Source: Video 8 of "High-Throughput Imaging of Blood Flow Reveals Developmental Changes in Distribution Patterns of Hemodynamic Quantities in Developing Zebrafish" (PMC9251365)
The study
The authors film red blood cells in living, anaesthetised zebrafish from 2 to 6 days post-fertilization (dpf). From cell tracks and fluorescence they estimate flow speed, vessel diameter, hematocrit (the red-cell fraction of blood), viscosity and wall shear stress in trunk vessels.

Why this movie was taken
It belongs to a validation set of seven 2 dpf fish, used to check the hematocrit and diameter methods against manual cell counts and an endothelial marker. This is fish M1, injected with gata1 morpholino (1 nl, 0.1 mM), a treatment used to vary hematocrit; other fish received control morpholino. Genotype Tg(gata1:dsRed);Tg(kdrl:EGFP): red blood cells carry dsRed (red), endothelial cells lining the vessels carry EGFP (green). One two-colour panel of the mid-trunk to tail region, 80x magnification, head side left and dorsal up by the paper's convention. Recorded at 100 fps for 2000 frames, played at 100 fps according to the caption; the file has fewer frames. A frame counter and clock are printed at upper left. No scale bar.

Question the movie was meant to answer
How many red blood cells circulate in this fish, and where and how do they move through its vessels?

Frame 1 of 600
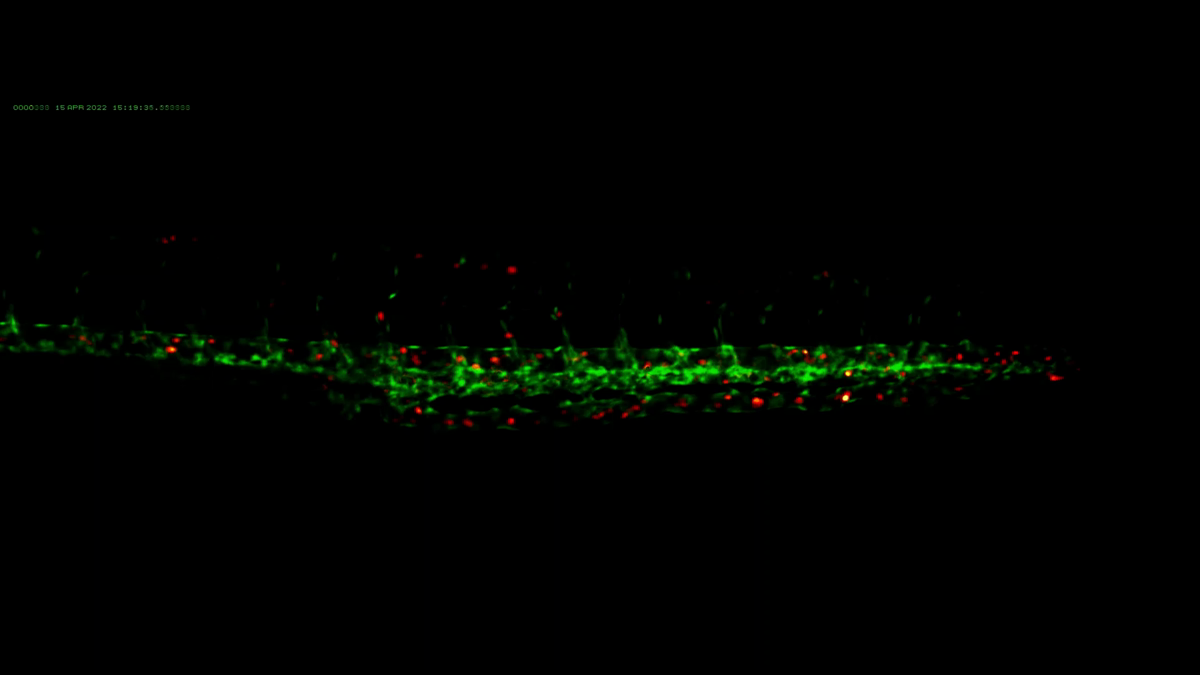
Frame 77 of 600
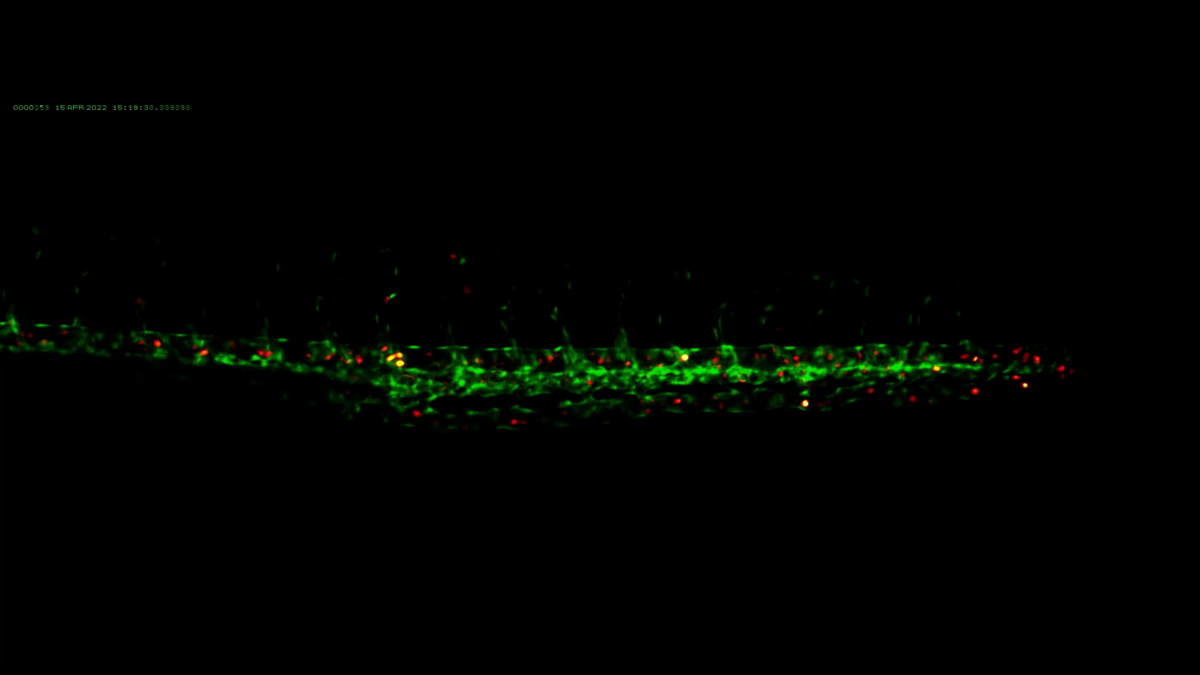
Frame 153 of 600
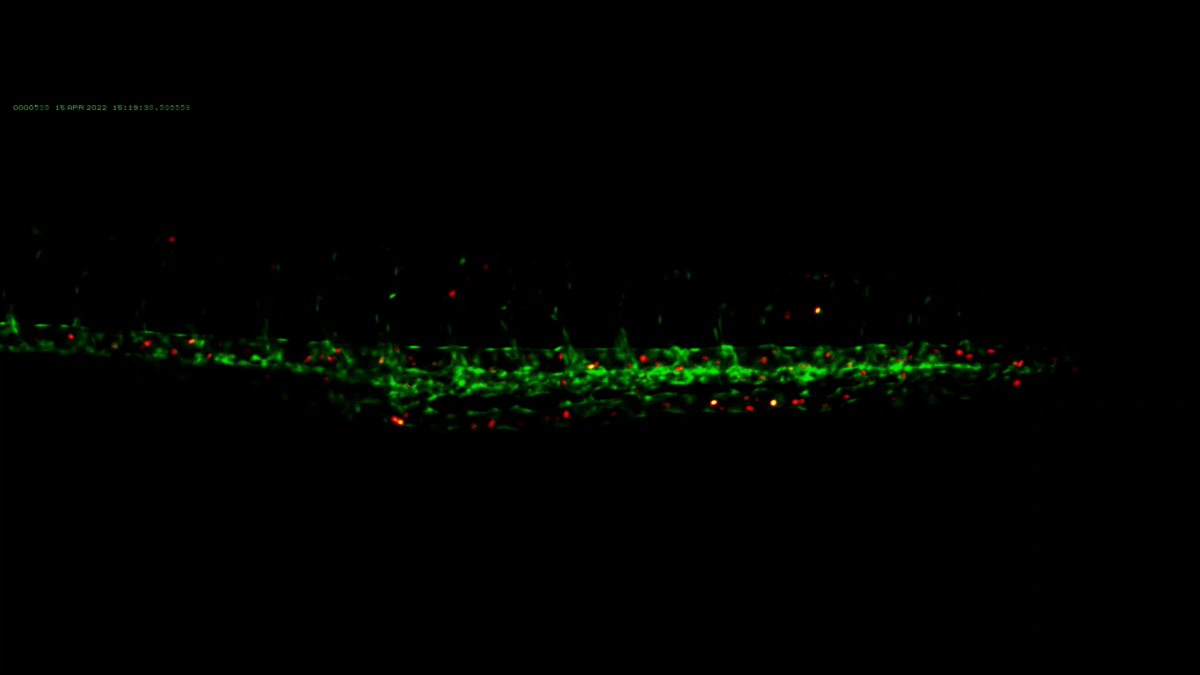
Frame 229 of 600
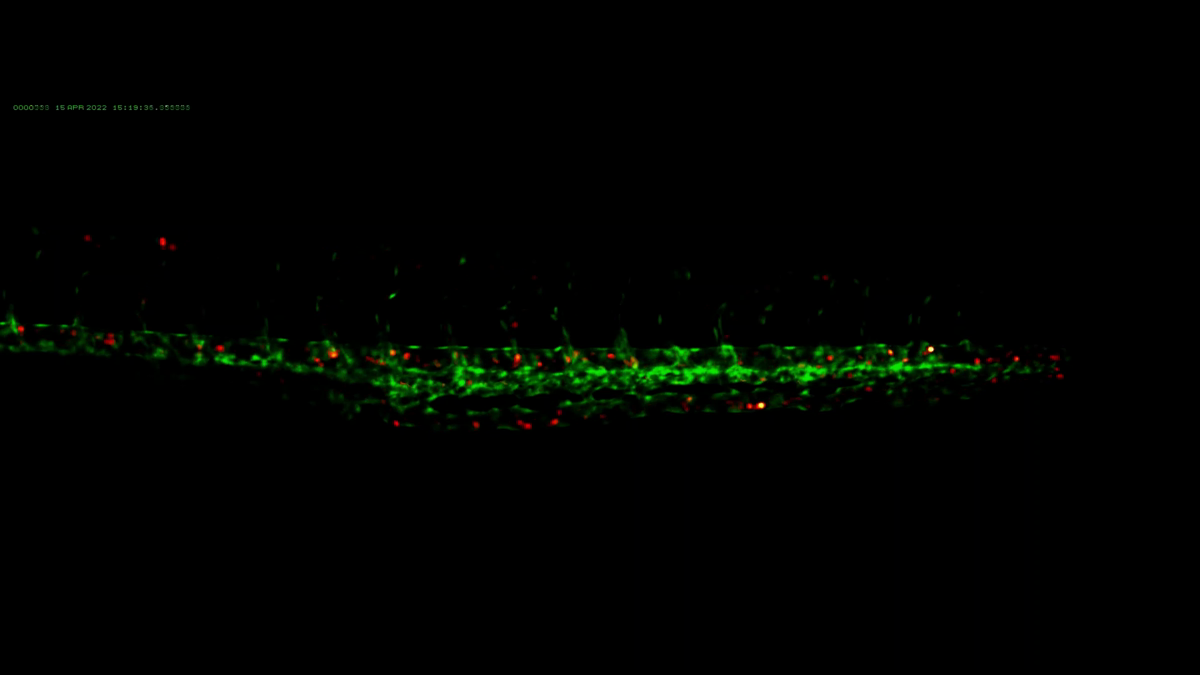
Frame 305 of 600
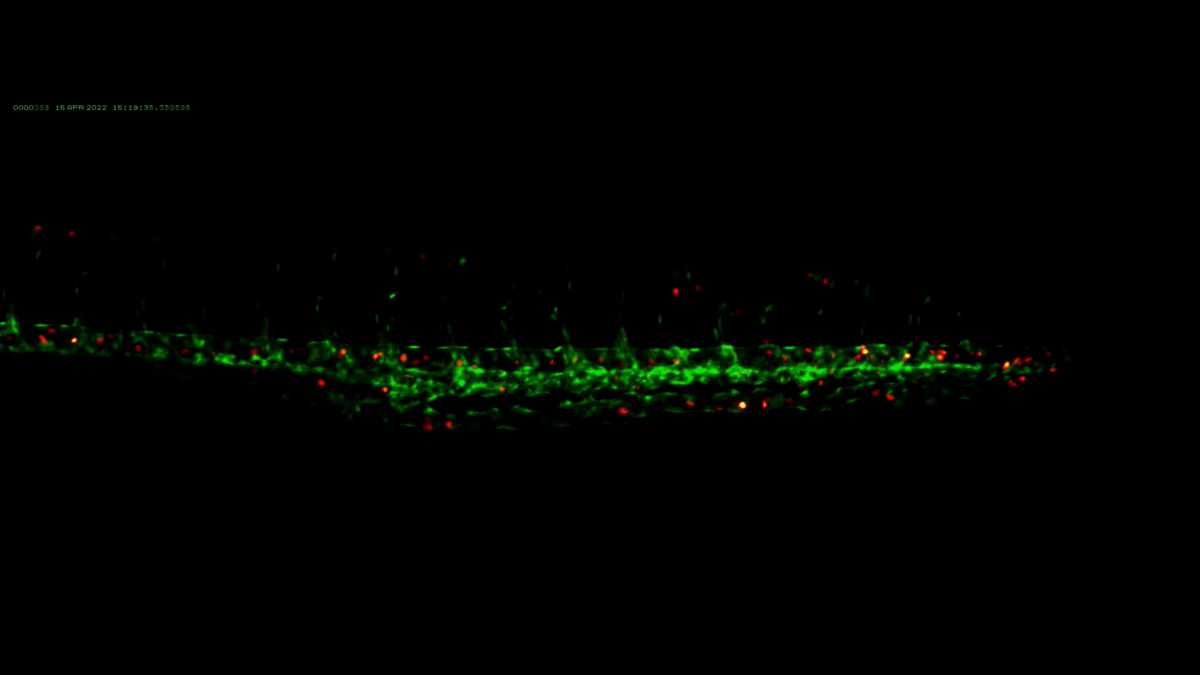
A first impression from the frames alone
One compact, very bright dsRed cell creeps headward for the whole movie while its neighbours stream past. Seen: a single bright, compact cell can be followed from first to last frame. It always moves headward. It is quick in the first 2-3 s, almost stalls around frames 188-257, then resumes a nearly steady creep. Passing cells briefly touch it (about frames 154, 274 and 411) and go on, so it does not block the channel. The notes found that it advances most just after each pulse. Known: in zebrafish, gata1 loss can divert erythroid progenitors toward myeloid fate, and blood progenitors lodge in the caudal plexus around 2 dpf. Inference: this may be a wall-interacting cell, such as an immature erythroblast or a progenitor with altered fate that retains dsRed, rolling under flow rather than circulating freely. A strongly labelled red cell or small clump dragged along the wall, or a slow side channel, is equally possible.

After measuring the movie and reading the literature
A blood cell creeps slowly along tail vein
In the tail vein of a young zebrafish with reduced red blood cells, one fluorescent blood cell creeps headward at about a thirtieth of its neighbours' speed, nudged on by each heartbeat; one of three other treated fish examined has a similar cell and neither of two control fish does, too few to blame the treatment.

What was not tested comes first: adhesion, wall contact in depth, rotation and cell identity cannot be settled in this movie, and a link to the morpholino cannot be shown with six fish.

What is seen is clear. One dsRed cell in the ventral caudal vein of morphant M1 is present in all 600 frames and draws a single steep line through a kymograph otherwise filled with fast, shallow streaks. It moves headward, with the flow, at 0.40 px per frame, while cells in the same projected channel pass at a median of 13. The first reader's description holds: quick, nearly stalled around frames 188-257, then steady. It gained ground in 59 of 59 beats, and its speed follows the pulse more strongly than any of 5,000 shuffled traces.

The best explanation is a cell repeatedly gripping the wall while the pulse pushes it. Free cells on its line or further ventral, in the slow half of the beat, still move at 5.5 px per frame or more (95 of 95), so position in the image alone does not make cells this slow. Against this reading, the cell lies clearly at the ventral edge only late in the track; earlier it would have to touch the near or far wall, and a slow channel at another depth stays possible. It is somewhat larger than free cells, so a doublet is possible too, though it is round and never splits.

It repeats in one of five other movies. M3, also a morphant, has a cell with the same speed, in step with its own pulse. M2, M4 and both controls show none in that channel, where a synthetic one was always detected. Two of four morphants against none of two controls is no evidence of cause, and controls have slow cells in inner branches. M5 was not opened.

The altered-fate idea has no direct support. The cell outshines most streaming cells but falls within the range of other slow cells of the same fish.

The source paper's passages and Figures S4-S8 do not mention it. Attachment and rolling of a red cell in this plexus is described at 32 hours under slower flow in PMC5054008. What remains new is the measured beat-locked creep beside fast neighbours, in two cells. Counting such cells in many controls and morphants, with a lineage reporter at cellular resolution, would decide the rest.

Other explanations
1. Hydrodynamic slowing near the wall without adhesion: 0.1. For: ventral bias. Against: in the slow half of the beat, 95 of 95 free triplets on its line or more ventral move at 5.5 px/frame or more. Not excluded: free cells may lie at another depth.
2. Separate slow channel or perivascular space overlapping in projection: 0.15. For: no depth information; a pulse would be transmitted; no clear edge position for much of the track. Against: it follows the curve of the stream for about 240 px and no second cell uses such a path in 20 s in M1.
3. Active crawling by a phagocyte carrying dsRed: 0.03. Against: beat-locked motion; far faster than crawling (established knowledge).
4. Artefact (drift, repeated frames, hot pixel): below 0.01.
Separate question, single cell or clump (compatible with any of 1-2 or the best explanation): clump or doublet about 0.2. For: bigger and brighter than free cells. Against: round, never splits in 600 frames, slow cells elsewhere reach similar brightness.
Separate question, caused by gata1 knockdown: cannot tell; 2 of 4 morphants, 0 of 2 controls (Fisher exact p = 0.4, hand-computed). M4, with greatly reduced hematocrit, has none, which does not favour a dose effect, though few cells circulate there.

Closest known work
Nearest opened: PMC5054008 (by keyword). In the caudal vein plexus of a living 32 hpf zebrafish, one red cell attaches to the wall and rolls; another hangs on a pillar; compared with simulation over 11 s. Same: single red cell, same plexus, wall attachment and rolling. Different: earlier stage, inlet velocity at most 60 um/s, no morphant. Left as new: a 20 s beat-locked creep at about 3% of the speed of free cells in the same channel (1 cell measured so, a second alike), at 2 dpf under fast flow. This is detail, not a new phenomenon.
Source PMC9251365 (by keyword): no mention found.
Abstract openings only, not opened: PMC8222393, arrest of circulating tumour cells under permissive flow, a different cell; PMC9524573, macrophage contacts with blood stem cells, no rolling mentioned.
Searches on gata1 loss returned no paper on adhesive dsRed cells in gata1 morphants; 10 searches are not an exhaustive check.

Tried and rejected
Reading the clock: blurred; time base from C2 heart rate instead. Two runs out of memory, redone smaller. First M3 track jumped to neighbours (1.23 px/frame), discarded; tighter gate used. Correlation estimate of free speed in M1 gave 1 px/frame because the creeper dominates it; triplet linking used instead; the other fish gave 15-18 px/frame. Triplet linking leaves 13 of 603 values below 2 px/frame, judged mislinks because scattered and often backward, but not checked one by one. Slow-blob counts per frame do not separate groups: C1 5.8, C2 1.5, M1 3.6, M2 1.7, M3 5.8, M4 0.02. 'Exceptionally bright' fails against other slow cells. 'Always at the wall edge' fails for much of the track.

